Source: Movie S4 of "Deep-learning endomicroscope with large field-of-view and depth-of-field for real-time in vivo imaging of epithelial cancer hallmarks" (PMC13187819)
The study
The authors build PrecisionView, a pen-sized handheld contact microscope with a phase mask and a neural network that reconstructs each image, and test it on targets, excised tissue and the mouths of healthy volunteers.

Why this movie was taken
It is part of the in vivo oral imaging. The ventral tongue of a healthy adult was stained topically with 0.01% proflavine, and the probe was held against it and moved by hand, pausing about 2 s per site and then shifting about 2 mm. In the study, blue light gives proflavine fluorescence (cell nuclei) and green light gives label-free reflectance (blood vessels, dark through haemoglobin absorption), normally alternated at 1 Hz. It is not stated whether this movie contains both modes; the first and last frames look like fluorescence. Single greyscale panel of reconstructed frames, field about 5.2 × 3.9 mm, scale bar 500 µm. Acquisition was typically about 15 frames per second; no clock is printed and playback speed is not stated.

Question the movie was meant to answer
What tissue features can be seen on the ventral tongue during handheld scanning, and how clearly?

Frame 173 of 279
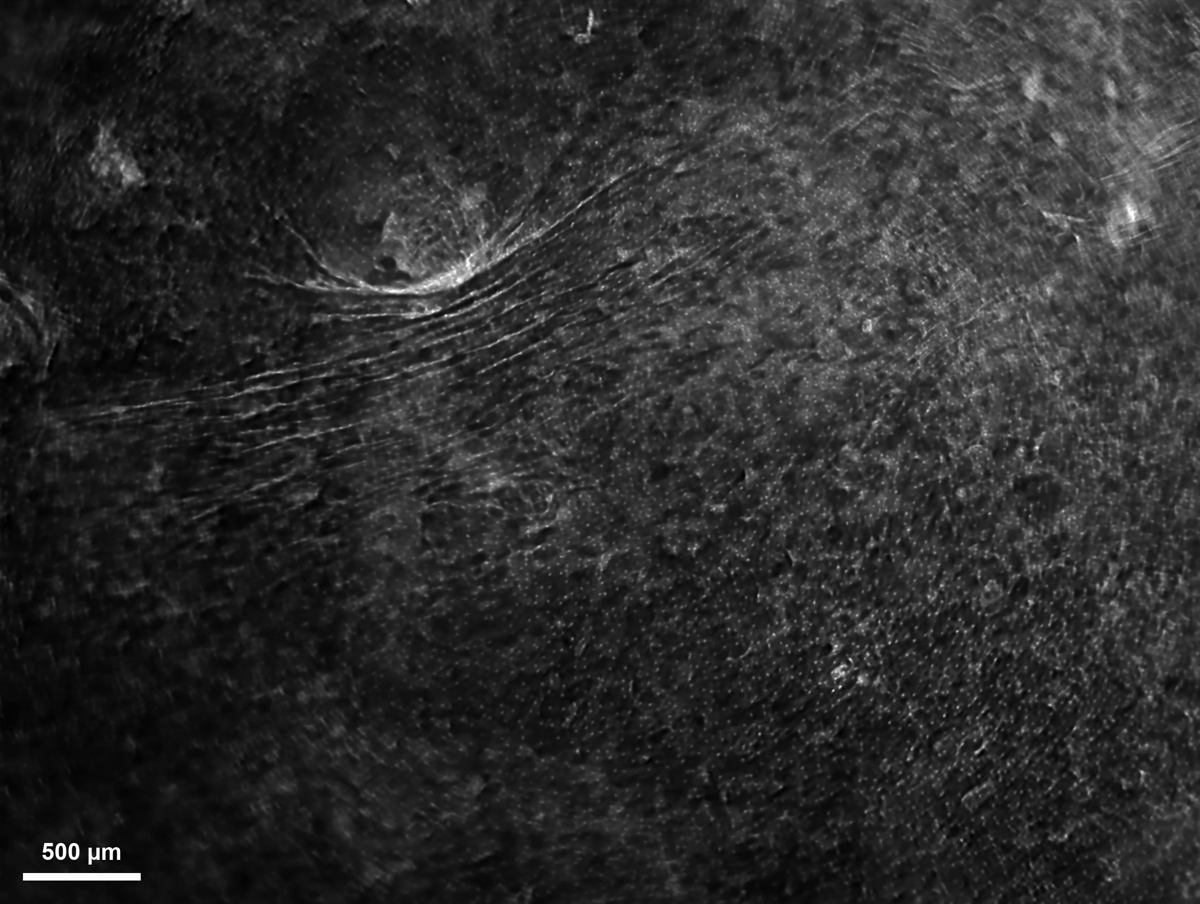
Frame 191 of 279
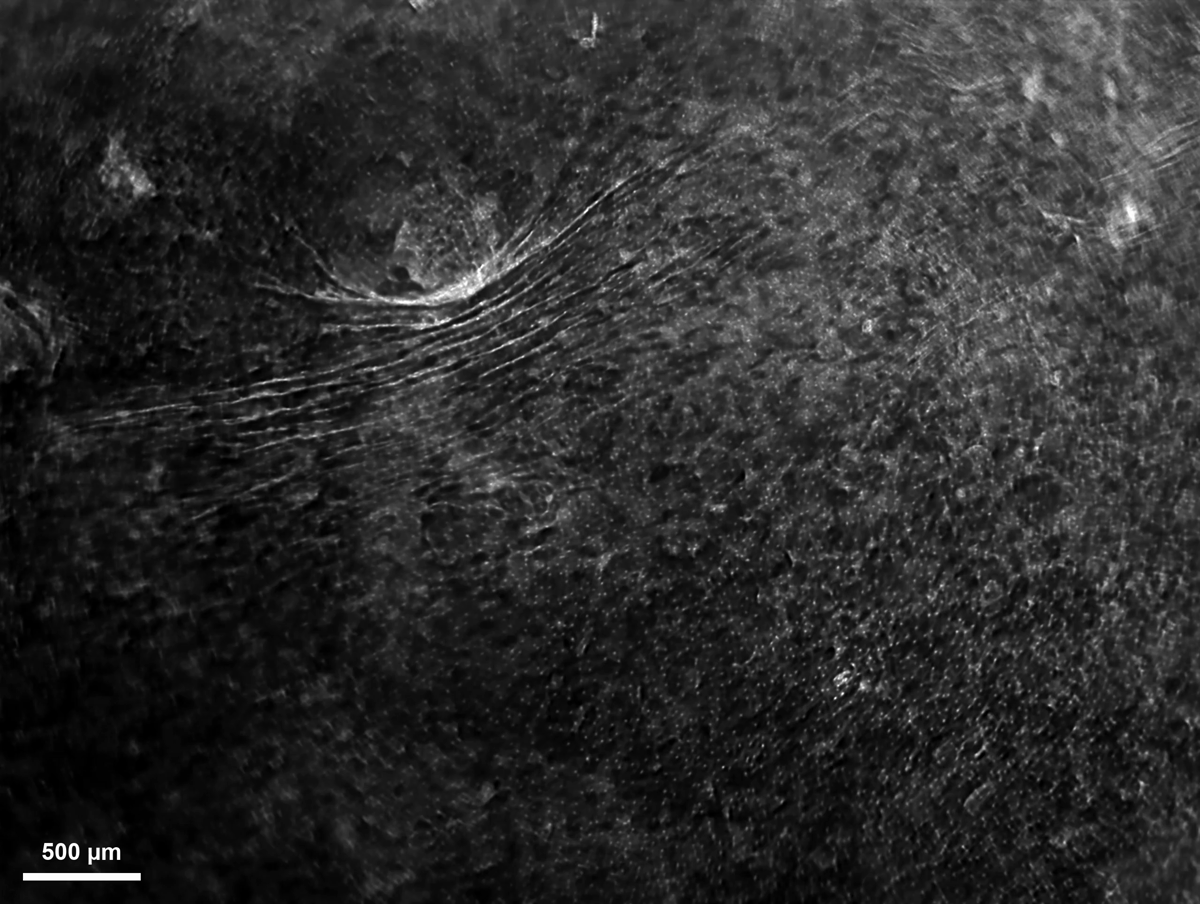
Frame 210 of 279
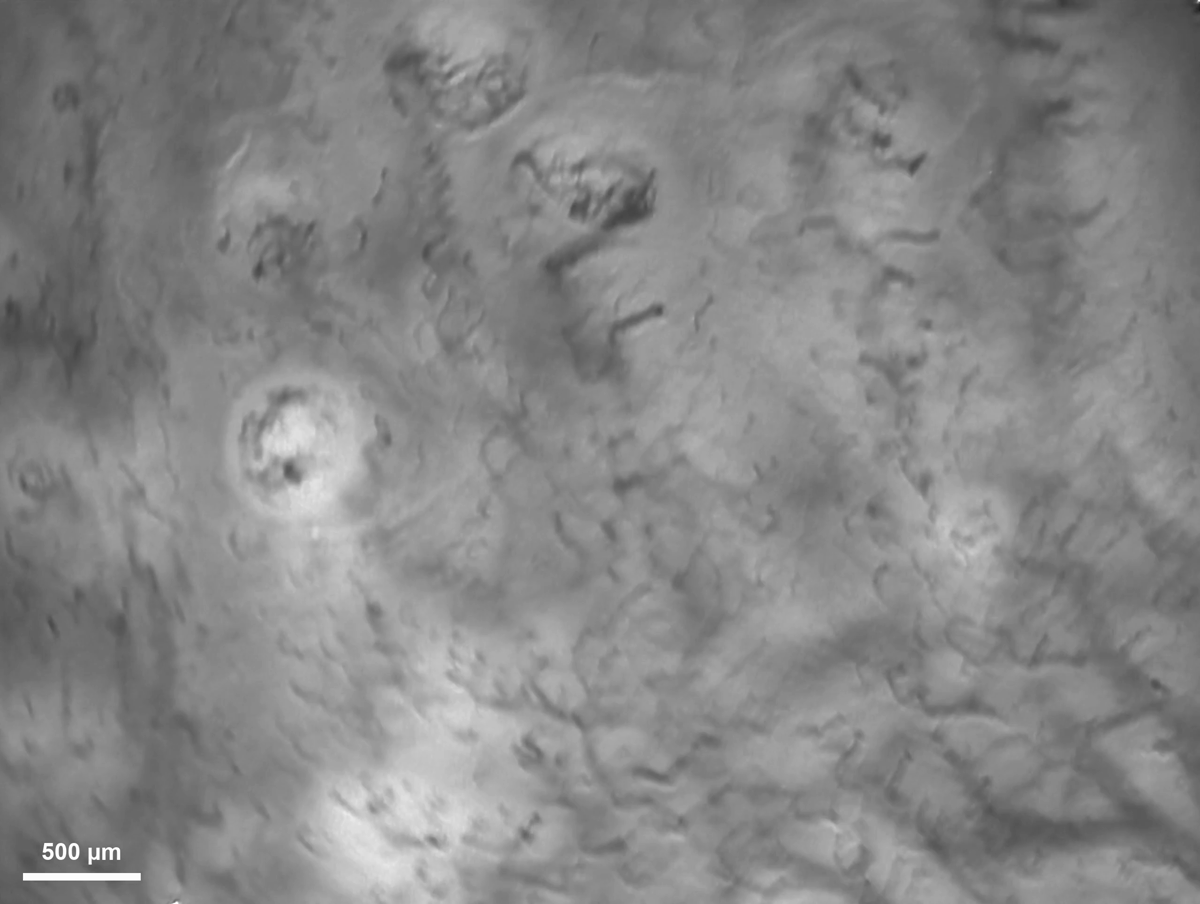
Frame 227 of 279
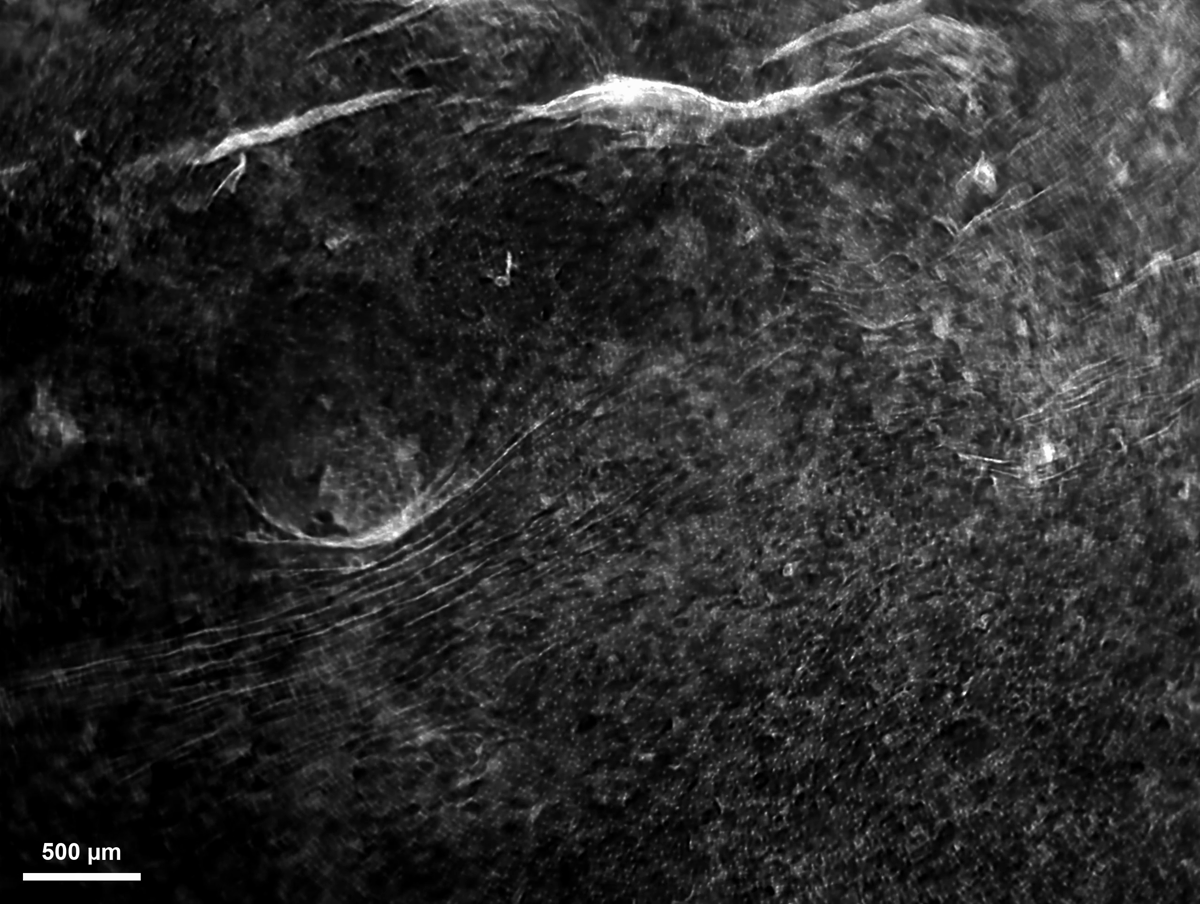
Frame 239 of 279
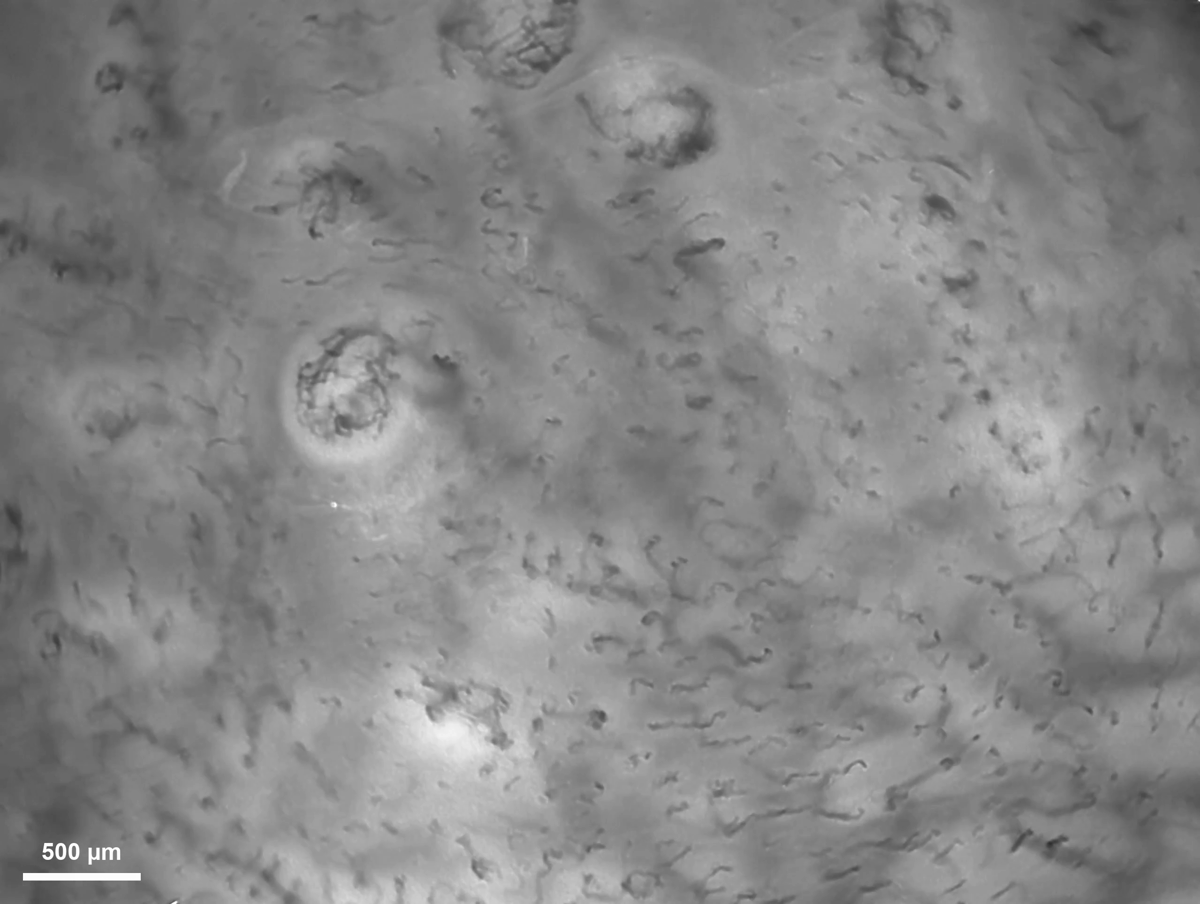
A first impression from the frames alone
Stained surface cells stay in place while the capillary bed slides under them, and the lag accumulates. Seen: nuclei on the right and centre reappear in the same place across 163-191 and hold still during 220-232 and 249-261. Over these intervals the vessels shift by about 0.1-0.3 mm, partly reversing between 161 and 191. By 278 the surface on the right lags the vessels by about half a millimetre or more. Established: epithelium interlocks with connective-tissue papillae, and ventral-tongue epithelium is only about 0.1-0.25 mm thick by OCT (values cited in the notes). Inference: reversible shifts may be shear within the mucosa, but the cumulative lag is too large for simple shear alone. Outer squames have probably slipped over deeper cells, or the probe held a stained film. The movie may therefore record how the shedding layers slide under contact, and it limits any overlay of nuclei on vessels.

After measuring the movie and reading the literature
Tongue surface can stick while vessels move beneath
In one movie of one volunteer's tongue, the stained outermost cells stayed locked to the microscope window while the blood vessels beneath moved 0.2 mm in about a second, and the two layers repeatedly shifted against each other by 0.1 to 0.4 mm.

Not tested, because the movie cannot show it: at what depth the two layers part, how hard the probe pressed, and whether the outer cells came loose. One claim also failed: the lag does not build up steadily.

Movie S4 alternates about every 14 frames between proflavine fluorescence, showing surface nuclei, and green reflectance, showing vessels. Six switch frames hold both in one exposure, so timing between modes cannot explain differences seen in them. Across the five intervals between these frames, nuclei and vessels changed register by more than 0.1 mm in four, and by 0.03 mm in one.

The clearest case is 162 to 176. Nuclei in most of the field moved 0 px while vessels moved about 49 px, 0.21 mm (overlay). Vessels then came partly back while centre and right nuclei still held. This is the only one of five intervals with static nuclei over vessels that moved so far. In 48-105, 119-162 and 176-262 the nuclei also travelled. Right-side nuclei again held within 0.3 px during 220-232 and 248-261, but vessels were seen only before and after.

The frames are not repeats, since raw images differ and other patches move. The pattern is not permanent residue, since it travels more than 1 mm with the tissue from 191 to 220. It behaves as a surface that grips the window and then slides: one slide began at the sides a frame before the centre, and in one block the left slipped while the right held.

Relative to frame 48, lag was 0.24 mm at 162, about 0.03 mm at 176, and 0.43 mm at 262, with about 0.1 mm error. The return to near zero favours elastic shear up to 176. The later offset is large for a nuclei-to-vessel depth of 50-200 µm (Fig. 1B), but the movie ends before any return could be seen. Slip of outer cells, or a film of shed cells, remains possible and unproven.

It did not clearly repeat. A weaker bracketing test exceeded 0.1 mm in 5/18 blocks here, 0/32 in lip, 0/23 in excised cervix and 3/14 in dorsal tongue; the largest dorsal one looks like reversed motion, and the other two are unresolved.

The paper mentions minor misregistration from rapid motion and hand-selects well-registered pairs; Fig. 5D shows overlays without measuring register. Fingertip sticking and slipping under a plate is known. What remains is one mucosal case and a caution for overlays.

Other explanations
(a) Permanent residue on the window: under 5%. From 191 to 220 the nuclear pattern travels about (-75,+247) px, close to the vessels' (-25 to -60,+209 to +243) px.
(b) Elastic shear of attached mucosa, no internal slip: about 50%. For: reversal in 177-190 and near-zero lag at 176 after 0.24 mm at 162. Against: 0.43 mm at 262 and perhaps 0.75 mm at 278.
(c) Coherent film of shed squames and saliva gripped by the window: about 30%. For: exact window-locking, wrinkle lines appearing late. Against: nuclei-scale texture fills the field and moves with the tissue in the big slide.
(d) Outer squames slipping over deeper, attached cells: about 20%; no depth evidence.
(b)-(d) are alternatives for where the lag sits, compatible with sticking at the window.
(e) Sequential-mode timing: excluded for the 162-176 case by single-exposure frames; not excluded for the 5/18 bracketing hits.
(f) Reconstruction or duplicated frames: unlikely; raw frames differ and other patches move in the same frames, and 105-119 stays in register.

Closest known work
Nearest opened: PMC12677895 (passages), OCT through a plate sliding on fingertips: skin sticks to the plate and is dragged, then slips, with subsurface strain tracked and limited horizontal shear. Same: stick then slip at a transparent plate with a subsurface reference. Different: ridged fingertip, controlled motion, ten participants. Left as new: the case on wet ventral-tongue mucosa under a handheld microscope, with 0.1-0.4 mm register changes between stained surface nuclei and vessels, in one movie.
Not opened (search abstracts only): PMC4191101 and PMC8169108, fingertip surface deformation at slip onset; PMC13114502, relative motion of vascular layers in mouse rectum; PMC6787684, mean oral epithelial thickness 336 ± 151 µm over sites. The ventral-tongue thickness cited by the first reader was not checked. Eight searches, not exhaustive.

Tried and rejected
Steady accumulation of lag: rejected; it was near zero again at frame 176. Duplicate frames. Permanent window residue. Relying on adjacent-mode frames: rejected, since motion reversal mimics slip, as in dorsal-tongue frames 172-189. First vessel match across 190-218 failed and was redone with a papilla-based prior. First mixed-frame chain lost many patches, mainly at frame 262; the rerun kept 22 of 48 for that interval. First four-movie run returned nothing, rerun singly. One framewise script crashed, rerun.

